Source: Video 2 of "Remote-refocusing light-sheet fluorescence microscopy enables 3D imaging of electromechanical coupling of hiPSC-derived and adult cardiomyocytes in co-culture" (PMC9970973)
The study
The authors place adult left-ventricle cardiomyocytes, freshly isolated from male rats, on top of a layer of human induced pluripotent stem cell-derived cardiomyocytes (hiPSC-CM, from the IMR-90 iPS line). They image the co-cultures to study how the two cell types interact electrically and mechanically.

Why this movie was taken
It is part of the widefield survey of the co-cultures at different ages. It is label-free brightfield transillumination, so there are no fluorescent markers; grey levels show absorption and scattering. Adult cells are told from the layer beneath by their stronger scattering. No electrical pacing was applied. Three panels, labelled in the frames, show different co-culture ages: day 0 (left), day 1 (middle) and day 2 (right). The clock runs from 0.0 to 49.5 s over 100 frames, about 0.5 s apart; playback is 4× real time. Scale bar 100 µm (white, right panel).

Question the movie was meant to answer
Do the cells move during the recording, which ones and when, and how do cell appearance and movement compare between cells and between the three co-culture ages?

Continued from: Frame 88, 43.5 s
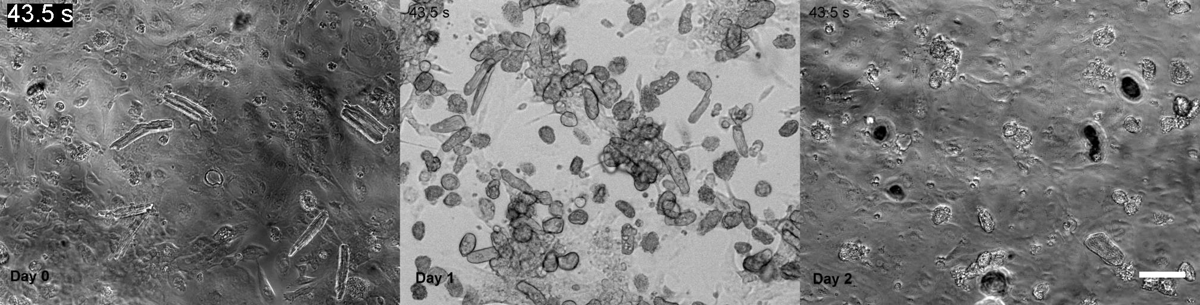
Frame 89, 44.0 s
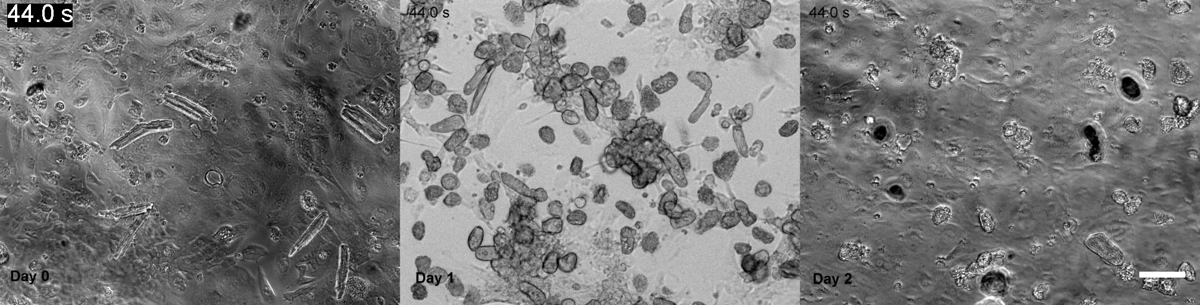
The day 1 culture contracts together again, a full twitch that goes from rest to strong shortening within half a second. The oval cell at the lower clump's edge is pulled inward by about 22 µm, keeping its shape, while the rod beneath it loses roughly a quarter of its visible length. The rounded cell by the upper rod shifts about 12 µm, reopening the gap to its neighbour. The short rod left of the clump shortens by about a fifth, the long vacuolated rod by about 16% and the small vacuolated rod by about 12%. The central and lower-right clumps condense together, while some isolated cells stay put.

The shared twitches are now separated by about 13, 8 and 14 s, less regular than the layer beats at day 0 or day 2. The contractions between them at single cells did not spread. Widespread, repeatable recruitment of the same adult-like cells favours slow, variable pacemaking, probably by hiPSC-CMs, over independent Ca²⁺ release, but does not by itself prove gap-junction coupling.

The day 0 layer is relaxing from its fourth beat, with the bent rod at rest length. The day 2 layer has just returned to rest.

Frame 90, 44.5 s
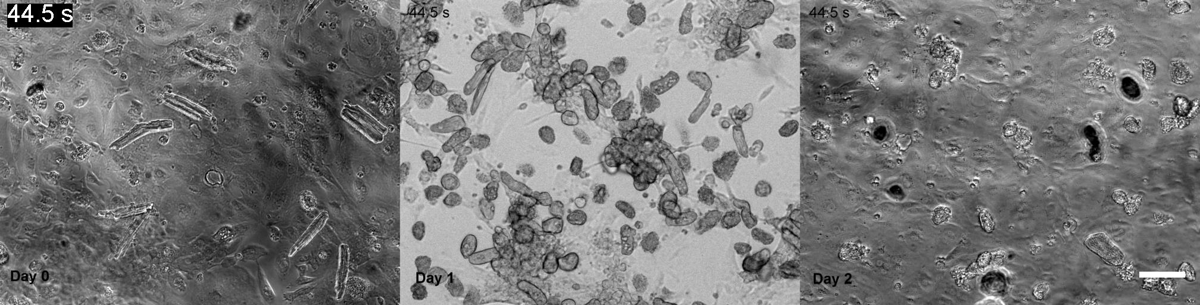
The day 1 culture relaxes, so the 44.0 s contraction is another brief twitch. Within half a second the oval cell at the lower clump's edge moves back out by about 18 µm, the rod beneath it shows roughly a third more of its length, and the rounded cell by the upper rod slides back, closing the gap. The central clump loosens too.

The short rod left of the clump gives a clear sign that an adult-like cell shortens itself: it lengthens by nearly a fifth and thins, with both ends moving apart while the granular cell beside it stays still. Towing would not easily do that. It has now shortened on all four shared twitches, so chance coincidence of its own Ca²⁺ release is unlikely. A small cell just below seems to elongate too, so excitation may reach cells with no visible attachment to the clump, although thin layer cells beneath could connect them.

The day 0 layer is close to the end of its relaxation, and the bent rod stays at rest length. The day 2 layer rests.

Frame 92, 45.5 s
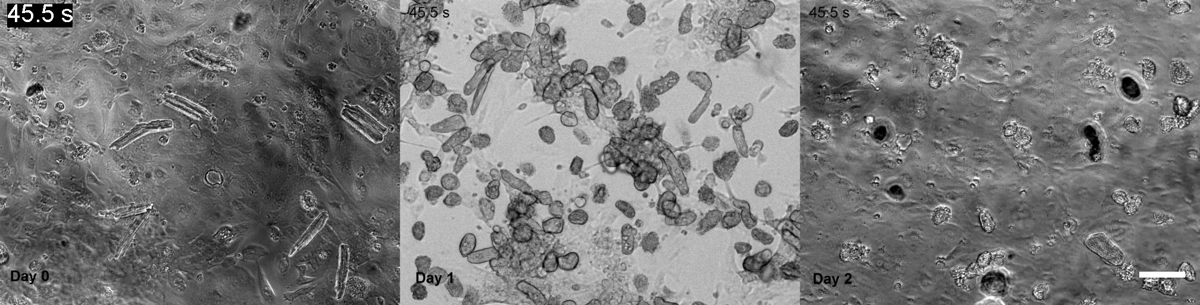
The day 1 culture completes its relaxation and returns to rest. By 45.5 s the oval cell at the lower clump's edge, and some rounded cells inside the clump, have drifted outward by perhaps another 2-4 µm, close to the flicker. The upper rod, its rounded neighbour, the short rod left of the clump and the central clump change little.

The earlier twitches ended with a similar small tail, so fast Ca²⁺ removal and cross-bridge detachment probably end the active force, and stretched attachments then settle slowly. The adult-like cells keep their resting lengths, with no sign of residual contracture after these repeated contractions. No second beat follows within 1.5 s of the 44.0 s contraction, so it again looks like a single twitch.

The day 0 layer reaches rest after its fourth beat, and the bent rod keeps its length. The day 2 layer rests too, but a few cells on it, including the granular cell that jerks often, move briefly by themselves near 45.5 s. Their activity is not tied to the layer beat and fits Ca²⁺ release of their own.

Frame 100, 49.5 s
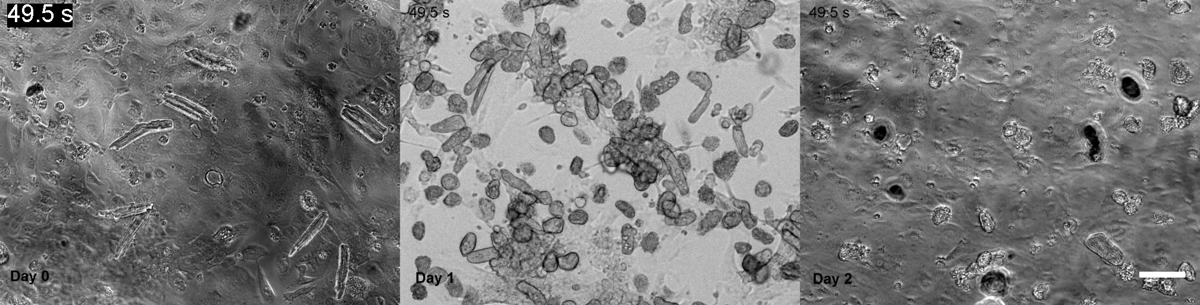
The day 1 culture makes no further shared twitch, but its lower-right clump contracts alone. Its cells hold their layout through 49.0 s. By 49.5 s the dark elongated cell at the clump's edge has become stubbier and turned, and the cells against it are bunched by perhaps 10-15 µm. The nearby small cell, the vacuolated rod and the S-shaped cell stay put, so neither stage drift nor a culture-wide twitch explains it.

This clump also contracted apart from the shared twitches at 16.5 and 40.5 s without recruiting the rest, so a local event is likelier than the start of a spreading beat. Ca²⁺ release within its cells, or a small pacemaker site whose excitation fails to spread, would fit. The separate rod on the right twitches once more at about 47 s, by about 11%, again out of step with the clumps. The recording ends before the clump's relaxation can be seen.

The day 0 and day 2 layers rest between beats, as their earlier intervals would predict. The bent day 0 rod keeps its length, having twitched with all four layer beats and at no other time.

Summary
Heart muscle cells shorten when Ca²⁺ activates their sarcomeres and relax as Ca²⁺ is removed. hiPSC-CMs can start beats themselves, whereas adult cells normally rest until excited or until their own stores leak Ca²⁺. All three cultures beat spontaneously. At day 0 the layer contracted across the field at 7.5, 19.0, 30.5 and 41.5 s, by only about half a micrometre, each beat lasting about 3 s. One bent adult rod twitched with every beat, shortening by 16-20% and relaxing within about a second, ahead of the layer. At day 1 the clumps, thin layer cells and several adult-like rods contracted together at 9.0, 22.0, 30.0 and 44.0 s. At day 2 the layer beat at about 2.5, 12.5, 22.0, 32.0 and 41.5 s, again by about half a micrometre. Between beats, single cells at all three ages twitched alone, probably from their own Ca²⁺ release. Slow hiPSC-CM pacemaking probably drove the shared beats. No cell visibly rounded up during the recording.

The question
Cells moved at every age. Day 0 and day 2 layers beat with small movements at fairly regular intervals of about 11 s and 10 s; day 1 beat irregularly, at 13, 8 and 14 s, with cell displacements up to about 22 µm, probably because clumps and loosely attached cells move freely. Adult rods differed: the bent day 0 rod, and a ragged one on two beats, twitched with the layer, others only rode with it by 1-2%, and two twitched alone at 33.5 and 35.0 s. At day 1 several rods shortened by 8-22% on every shared twitch, while a rod on the right kept its own timing and some isolated cells stayed still. At day 2 most adult-like cells moved with the layer by a micrometre or less, which carriage could explain, and several jerked between beats. Rods prevailed among adult cells at day 0, rods mixed with rounded cells and clumps at day 1, and rounded, granular cells dominated at day 2. One field per age cannot establish an age trend, and half-second sampling cannot resolve the order of activation. Cell identity was judged by appearance alone.

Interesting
First, some adult rods seem to be paced by the layer within the first day. The bent day 0 rod followed four of four beats and at 41.5 s was fully shortened when the layer had made only about a quarter of its movement, so it was not towed. Confidence is fairly high for shared activation, moderate for gap junctions as the path; imaging Ca²⁺ with a gap-junction blocker, and separately with contraction blocked, would separate coupling from stretch.

Second, adult-like cells twitched faster than the layer. The rods recovered in about half a second to a second, while the layer took 2-3 s and, at 30.5 s in day 1, was still contracting as rods relaxed. Slower Ca²⁺ removal in immature cells is the likely reason; comparing Ca²⁺ decay in labelled cells of both types would test it.

Third, some cells fired both with and between shared beats. The rod at the day 1 lower clump contracted alone at 5.5, 17.5, about 28.5 and 38.0 s, some 6-9 s after the preceding shared twitch where one had been recorded. A small rimmed day 2 cell did likewise, about 6-8 s after layer beats. A shared beat may empty the sarcoplasmic reticulum and restart a refilling clock; work in rat trabeculae under isoproterenol and caffeine found a similar refractory gap before spontaneous contractions, though far shorter (PMC6062622). Confidence in the timing is moderate and in the cause low; Ca²⁺ imaging with ryanodine-receptor inhibition would test it.

